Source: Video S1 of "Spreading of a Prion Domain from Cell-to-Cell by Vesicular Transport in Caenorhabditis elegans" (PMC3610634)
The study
The authors express versions of NM, the prion domain of the yeast protein Sup35, fused to YFP in the body wall muscle of the nematode Caenorhabditis elegans (unc-54 promoter), and examine the effects on the animals. The versions differ in their oligopeptide repeats: normal (NM), repeats 2-5 deleted (RΔ2-5) or expanded (R2E2).

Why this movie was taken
It is one of three matching movies, one per version, used to compare whole animals. This one shows the RΔ2-5m::YFP line. Twenty L1 larvae were placed on a fresh plate with a bacterial lawn and grown for four days at 20°C before filming; in wild type this is long enough to reach adulthood and have progeny. It appears to be a single greyscale transmitted-light view of freely crawling worms; YFP is not shown. Filmed for 30 s at 2.8 frames per second (84 frames, about 0.36 s apart); played at 5 frames per second. No scale bar or printed clock.

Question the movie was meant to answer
How do these animals move, and what sizes and numbers of worms are on the plate after four days?

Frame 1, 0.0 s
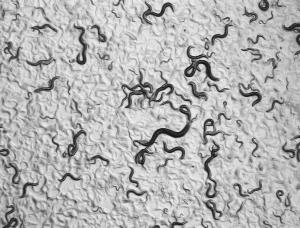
Each worm crawls using four strips of body wall muscle, 95 cells in all, running along its length. On agar it lies on its side, and motor neurons contract dorsal muscle while relaxing ventral muscle, then the reverse, so bends travel along the body and push against the surface film. In this line the unc-54 myosin promoter drives RΔ2-5 NM::YFP in those same cells. In yeast, losing repeats mainly stops Sup35's prion form from being stably maintained and passed on (PMC3132755), so the movie tests whether muscles carrying this version still support crawling, and whether the animals still grow and breed.

The population has already reproduced: far more than the twenty founding L1s are in view, and they range from thread-thin small larvae through intermediate sizes to a few long, thick animals. The largest are probably founders grown to adulthood, and most of the smaller ones their progeny, though a slow-growing founder could look like an older larva. Many bodies hold smooth, alternating bends, the posture of normal crawling, so their muscles can at least bend the body in both directions. Others are looped, perhaps turning or reversing, and several overlap in a cluster. Speed and wave propagation cannot be judged from one frame.

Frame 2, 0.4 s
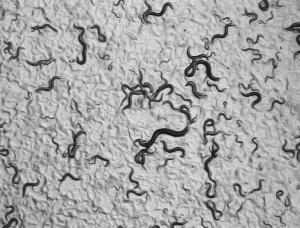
The muscles are driving real crawling: within about a third of a second several worms have shifted along their own body curves. The large animal near the centre has drawn one end back along its path while its main bends stay almost where they were on the agar. That is how worms with good grip crawl: each body segment follows the one ahead, so the wave travels backward along the body but hardly slips against the surface. A mid-sized worm nearby advances similarly, hooking its leading end into a new bend, and the animal above the looped adult has partly uncurled. RΔ2-5-expressing muscle is therefore contracting and relaxing in sequence at more than one body size.

Other worms barely change, perhaps pausing or feeding, and one step is too short to call them impaired. The longest outline at the start now appears to be two animals touching: a gap has opened between the large worm and a thinner, looped one, so length estimates in crowded spots need care.

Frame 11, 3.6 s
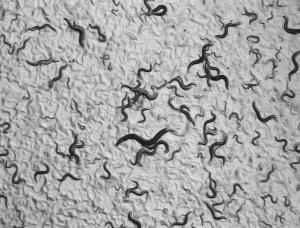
The large adult is crawling forward with little slip, so its RΔ2-5-expressing muscle is passing bends along the whole body. Over about three seconds it advances roughly two-fifths of its length. One crest and one trough stay nearly fixed on the lawn while the body slides through them, so each bend moves back toward the tail. The thin trailing end, probably the tail, leaves a faint groove in the bacteria. The worm moves fast at first, slows midway, then pushes on; such modest, uneven progress is common in wild-type worms on food.

A worm at the plate view's edge folds from an S into a tight loop, probably an omega-like turn, which takes strong one-sided contraction. Mid-sized worms also travel, while a few animals barely move, probably dwelling to feed, although weakness in those individuals can't be excluded.

The "looped adult" noted earlier now appears to be at least two overlapping worms pulling apart.

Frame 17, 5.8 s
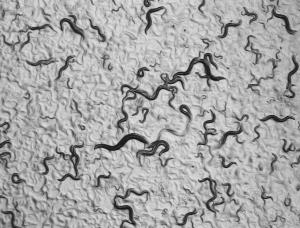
The large adult now crawls faster, covering roughly two-fifths of its body length in about two seconds, so its RΔ2-5-expressing muscle can sustain forward waves. The leading end makes a new bend while the crest behind it stays nearly fixed on the agar, and the vacated groove preserves the sinuous path the tail followed. The slimmer animals beside it barely move, so the adult slides clear.

The worm that looped at the edge of view straightens and heads out in a new direction, which strengthens the reading of an omega-like turn: one-sided contraction followed by release. Thick animals elsewhere also advance, and a long, thinner one slides out of the cluster, so crawling is not limited to one exceptional adult. A small larva near the cluster curls and partly reopens, suggesting that young muscle can also bend strongly.

Some neighbours scarcely shift, and one mid-sized worm stays looped throughout. They may be dwelling or turning slowly; a muscle defect can't be judged from this.

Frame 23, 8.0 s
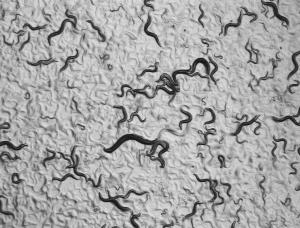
The large adult switches from forward crawling to a reversal: after one last small advance it backs up by roughly a fifth of its length, pushing its thin tail end back into the path it had vacated. Its crest stays almost fixed on the agar while the trough ahead passes to the leading tip, so bends now run toward the probable head. In other work, a reversal means that motor control shifts from B-type to A-type motor neurons, driving the same muscles; a touch from a neighbour could have triggered it, but that is a guess. RΔ2-5-expressing muscle thus supports waves in both directions.

Another thick worm slides around a nearly fixed crest into the cluster. The tightly looped worm beside the groove opens into an S, and the curled small larva straightens into shallow bends, so those coils were turns rather than lasting contractures. A small animal elsewhere remains coiled, and its state is unclear.

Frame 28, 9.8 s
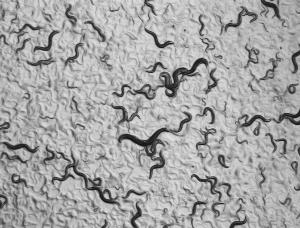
The large adult sustains its reversal, backing up steadily by a third to two-fifths of a body length. Its narrow end leads and curves along the old groove, which strengthens the view that it is the tail. The same bend stays almost fixed on the agar while the body slides backward through it, leaving that bend near the probable head. RΔ2-5-expressing muscle thus carries a tail-to-head wave with good grip. In other work, long reversals often end in a sharp turn, but none has occurred here. By the end, the tail meets a smaller worm advancing from the opposite direction.

The thick worm at the cluster slides a little further in. A mid-sized animal already lying there draws in from the other side and curls one end into a tight loop, so the deep U in the cluster is made by overlapping bodies, not by the thick worm alone. Another animal separates from a worm touching it and moves off. The small animal that had stayed coiled now extends one end, so it was not locked in contracture, while a larva at the edge of view curls into a ring. Several others barely move.

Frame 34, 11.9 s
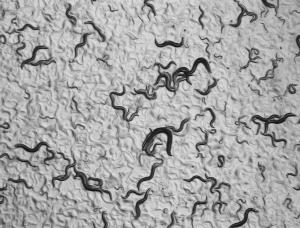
The large adult keeps reversing, but its leading end, probably the tail, now leaves the old groove. It meets the smaller worm, hooks to one side and pushes on, gaining roughly two-fifths of a body length in two seconds, about the same pace as before with a quickening at the end. The crest stays almost fixed on the agar while the body slides through it, and the trough reaches the trailing tip, leaving an inverted U. This is still a travelling wave with good grip, now deepened by strong one-sided contraction. Contact may have deflected the animal, but that is a guess. Both tips look tapered, so it is the order of movements, not shape, that supports calling this a reversal: the end now leading is the one that trailed in the opening run.

The thick worm that had slid into the cluster slides out again around its crest. Mid-sized worms below the adult also advance, and one coiled small animal opens into shallow bends, while another stays coiled. RΔ2-5-expressing muscle thus supports crawling and changes of direction in several animals, although some neighbours still barely move.

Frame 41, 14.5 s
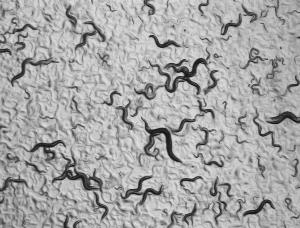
The large adult changes direction again. For nearly two seconds its free end, the one that has led the reversal, pushes onto open lawn by about a quarter of a body length, while the other end withdraws from the inverted U over a nearly fixed crest. It then stops and draws back slightly, and the opposite end begins to move out past the crest along a new path. This is the end that led the opening run, so the animal is probably switching from its reversal back to forward crawling. RΔ2-5-expressing muscle therefore follows a quick switch in wave direction, probably commanded by the nervous system. The leading tip of the reversal is on open lawn when it stops, so nothing seen there blocked it.

A smaller worm remains in the left limb, so the earlier U was partly two animals lying side by side. A thread-thin process beside the crest already stood out while the adult's own end still lay along that limb, so it probably belongs to a small neighbour rather than to the adult.

A small coiled animal opens into shallow waves and crawls off, and a ring-shaped one uncurls, arguing against fixed contracture in either. Several thick worms slide free of their neighbours, while others barely move.

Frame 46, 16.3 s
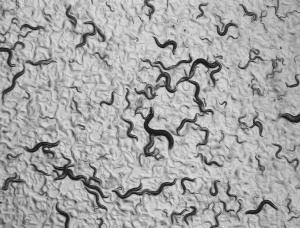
The large adult carries on in the direction of its latest switch, so the brief drawing-back was the start of a sustained run. Over nearly two seconds it travels roughly a quarter to a third of its length, withdrawing the end that had pushed onto open lawn. The curve behind stays almost fixed while the body slides through it, and the leading end swings into a new opposite bend. RΔ2-5-expressing muscle thus re-established an orderly wave within a second or two. The leading end is thick, and the thin process near its tip pulls away as a separate small worm. Because the end now leading also led the opening run, this is probably forward crawling resumed.

A thick worm pulls out of the cluster around its crest, trailing a fine, tail-like end, so it too is probably crawling forward. A mid-sized animal also slides out, and another large worm is leaving the view. One apparently long animal separates into a moving thick worm and a nearly still thinner one. The looped mid-sized worm remains mostly looped.

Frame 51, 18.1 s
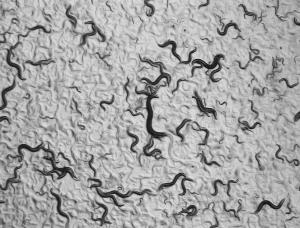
The large adult keeps its run going: its trailing end withdraws along the groove by roughly a quarter to a third of a body length, while the main bend stays nearly fixed on the agar. The wave therefore still grips well, but the leading half straightens instead of forming another deep bend. Its tip, probably the head, reaches a tangle of small worms about midway, then gains little visible ground. The trailing end keeps coming in, so the front is probably sliding among or bending against these neighbours, rather than the muscle stopping.

Nearby, a thick worm slides around its crest and extends toward a smaller animal, and another pushes along its arch and hooks its leading end. One large worm enters the view as another leaves. A small U-shaped animal opens while a different one curls into a ring. RΔ2-5-expressing muscle supports travel and strong bending across sizes, although several worms barely move.

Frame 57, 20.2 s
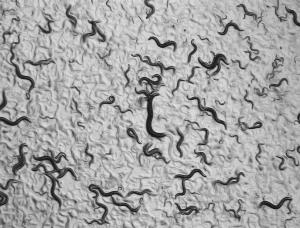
The large adult switches direction again. For about the first second it finishes its run: the leading end bends sharply aside from the tangle of small worms and extends onto open lawn, while the trailing end shortens. This supports the earlier reading that its front was bending against neighbours rather than stopping. It then backs up, withdrawing most of that hook and pushing the opposite end back toward the vacated groove. The net shift is small because the two movements nearly cancel, not because RΔ2-5-expressing muscle failed. The withdrawing end is the probable head, so this is probably a second reversal. Crowding may have prompted the switch, but that is a guess.

Elsewhere, a thick worm slides around a nearly fixed crest and leaves a smaller neighbour, and another stretches out along its thinner companion. A mid-sized worm beside the adult folds into a hairpin within about a second, probably an omega-like turn, and a smaller one also loops. Strong one-sided contraction is therefore available at several sizes, while some animals barely move.

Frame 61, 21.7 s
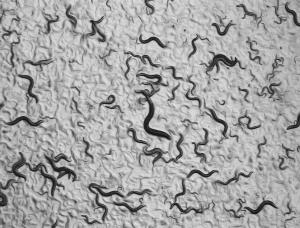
The large adult carries on in the direction of its latest switch, but slowly: in a second and a half its groove-side end pushes out by only about a tenth of a body length while the sharp bend behind it stays nearly fixed. The straight half near the tangle takes on a shallow opposite bend, so RΔ2-5-expressing muscle is still passing alternating curvature. The end drawing away from the small worms looks thinner than the groove-side one, which alone would suggest a tail, but neighbours overlap it and it is the end that led both earlier forward-looking runs. The order of movements therefore still favours a slow reversal.

Other thick worms are faster. One near the edge of view covers roughly two-fifths of its length around a fixed crest, and another above the adult does nearly as well, hooking its leading end. The adult's slowness is therefore probably its own behaviour or crowding, not a limit common to this line.

A tightly looped worm beside the adult opens within about a second, and so does a ring-shaped one, while another stays coiled. Two apparently long animals separate into touching pairs, again cautioning against size estimates from single outlines.

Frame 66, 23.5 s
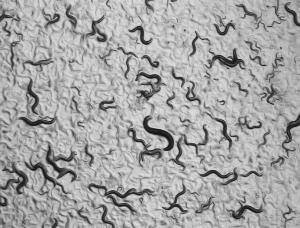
The large adult recovers from its slow phase and crawls on in the same direction, so the earlier slowness was not a limit of its muscle. In under two seconds its groove-side end advances by roughly a third of a body length and curls into a deep opposite bend, turning the body into an S. The older bend stays nearly fixed on the lawn and ends up close to the trailing tip, so the wave passes along the whole body with good grip. The trailing end pulls free of the small worms and leaves a groove where it lay. The end leading here is the one that trailed in the opening run, so this is probably still the reversal. By the end the trailing tip, the probable head, begins to hook to one side.

Other RΔ2-5 animals keep pace: one above hooks its leading end into a new direction, and a slimmer one slides on, trailing a finely tapered, tail-like end. The coiled worm to the side becomes a narrow hairpin, while some neighbours scarcely move.

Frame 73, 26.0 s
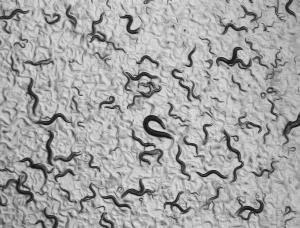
The large adult switches direction and goes straight into an omega-like turn. The run of the groove-side end stops almost at once, and that end withdraws over the next 2.5 seconds by about a third of a body length, straightening and leaving a fresh groove. The opposite end, which had been trailing, now leads: it curls sideways and sweeps round until it lies close to the animal's own other half, leaving a teardrop-shaped loop. RΔ2-5-expressing muscle can therefore hold a deep one-sided contraction in front while the rear keeps moving. In other work, an omega turn begins with a steep ventral bend of the head as the animal resumes forward movement after a reversal, and the head then slides along the body (PMC3614513). The sequence here matches that, so the curling end is probably the head, as its lead in the opening run also suggests; which side is ventral cannot be seen.

Other thick worms slide around nearly fixed crests, one leaving the cluster, and a curled worm above it opens into an arch. The narrow hairpin changes shape, with one end curling tightly, so it is active. One touching pair barely moves.

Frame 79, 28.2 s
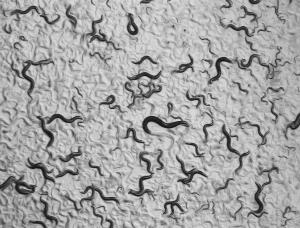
The large adult completes its reorientation: its leading end slides back alongside its own rear half and straightens into a new, opposite bend, so the body now lies at more than a right angle to the line it held before the turn. In about two seconds it advances steadily by well over two-fifths of its length. The old bend stays nearly fixed on the lawn, while the trailing end withdraws through it and leaves a faint groove. RΔ2-5-expressing muscle thus releases a deep one-sided contraction promptly and resumes alternating waves. That supports an omega-like turn, and with it the view that the leading end is the head, although the tip now overlaps a small larva, so its shape does not help.

Similar bending occurs at other sizes: a mid-sized worm near the edge of view closes from an S into a tight teardrop, and a small larva beside the adult curls one end. A thick worm pulls free of its crowded neighbours, and another opens from a deep bend into an S. The arch below the adult separates into two animals, while a worm next to it that had lain nearly straight hooks one end and folds into an arch.

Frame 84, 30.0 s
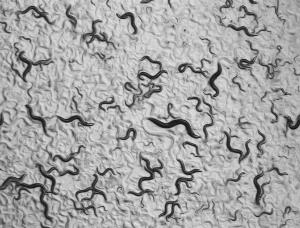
The large adult ends the movie in a steady run away from its turn, so its RΔ2-5-expressing muscle has gone from deep one-sided contraction back to ordinary travelling waves. In under two seconds it advances by roughly a third of its length. The leading end first bends aside and then pushes on, while that new crest stays nearly fixed on the lawn and the trailing end slips out of the old hook, leaving the turn's path as a groove. Its body axis has swung by roughly 135° from before the turn. Both tips taper, so shape does not settle which is the head, but the end that leads here also led the opening run and made the deep turn, so this is probably forward crawling.

The teardrop-shaped worm near the edge of view opens into a hook, which supports an omega-like turn there too. A curled worm beside the cluster relaxes into an S, another winds into a tight coil, and a thick worm above the adult slides along by about two-fifths of its length.

Across 30 s, RΔ2-5 animals of several sizes crawl and turn in a plainly reproducing population. Subtler slowing or growth delay would need measurement against the matching lines.

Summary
Body wall muscle, here expressing RΔ2-5 NM::YFP, moves these worms by alternating dorsal and ventral contraction, and the nervous system sets the wave's direction. At 0.0 s the population already spanned thread-thin larvae to a large adult. From 0.4 to about 6 s that adult travelled along its own sinuous path with its bends nearly fixed on the lawn, so its muscle passed orderly waves with little slip. It then switched direction four times: near 6.4 s, 14 s, 19.3 s and 23.6 s. The same end led from 0 to 6 s, 14 to 19 s and 23.6 to 30 s, and the other end led in between. After the last switch the first of these ends curled through an omega-like turn (23.6–28.2 s) and the animal crawled steadily away. In other work, such a turn starts with a head bend as forward movement resumes after a reversal (PMC3614513), so that end is probably the head and the two runs led by the other end are probably reversals; tip shape alone does not prove it. Other thick worms, mid-sized animals and small larvae also crawled, coiled and reopened, while several stayed almost in place. Most coils followed were therefore active bends rather than lasting contractures.

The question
The movie answers this well for movement and partly for size and number. RΔ2-5 animals of several sizes crawl by travelling waves, reverse direction and make deep turns (0.4–6, 6.4–14, 23.6–30.0 s), with no obvious paralysis across the population. The large adult covers roughly 0.13–0.2 body lengths per second in its steadier runs. About 50 to 60 clearly dark worms or touching groups are in view at any time, plus fainter larvae, far more than the twenty founders. One adult is conspicuously large, a number are thick, and many are mid-sized or thread-thin, so growth and reproduction have occurred. In the matching movies, viewed the same way, the NM field holds two large worms and a few small larvae, and the R2E2 field one large coiled worm that stays in place and hardly anything else that moves. The same brightness measure finds 3–4 worm-sized objects and 1, against about 50 here. That fits a milder effect of RΔ2-5, but each is one field of one plate and magnification is not stated. Exact numbers and sizes are not answerable: worms overlap, enter and leave, the smallest fade into the lawn's texture, and there is no scale bar. Whether speed, growth or brood size equals wild type needs a wild-type movie and measurement.

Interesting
1. Some animals hardly move for most or all of the movie. One apparent touching pair keeps its place from 0.0 to 30.0 s, with at most a small bend at one tip, while similar-sized neighbours travel. They could be dwelling, in the sleep-like lethargus before a moult, or weak. The lack of travel is clear but its cause is not. Longer tracking, pharyngeal pumping, touch response and single-worm YFP imaging would separate these.

2. One adult is about one and a half times as long as the next thick worms, which grade into a broad range of sizes. Most founders may lie outside the view, or founder growth may be uneven; mid-sized worms could be older progeny or delayed founders. I am fairly sure of the size spread but not of its origin. Following individually housed L1s, with staging by gonad and vulva, would test it.

3. The large adult changes direction four times in 30 s in a crowded field. Contact could trigger these switches, but at the first two (6.4 and 14 s) its leading tip was on open lawn, so contact at that tip does not explain them; contact elsewhere on the body, or spontaneous switching, could. Confidence in either is low. Comparing isolated and crowded adults, and touch-insensitive mutants such as mec-4, would test it.

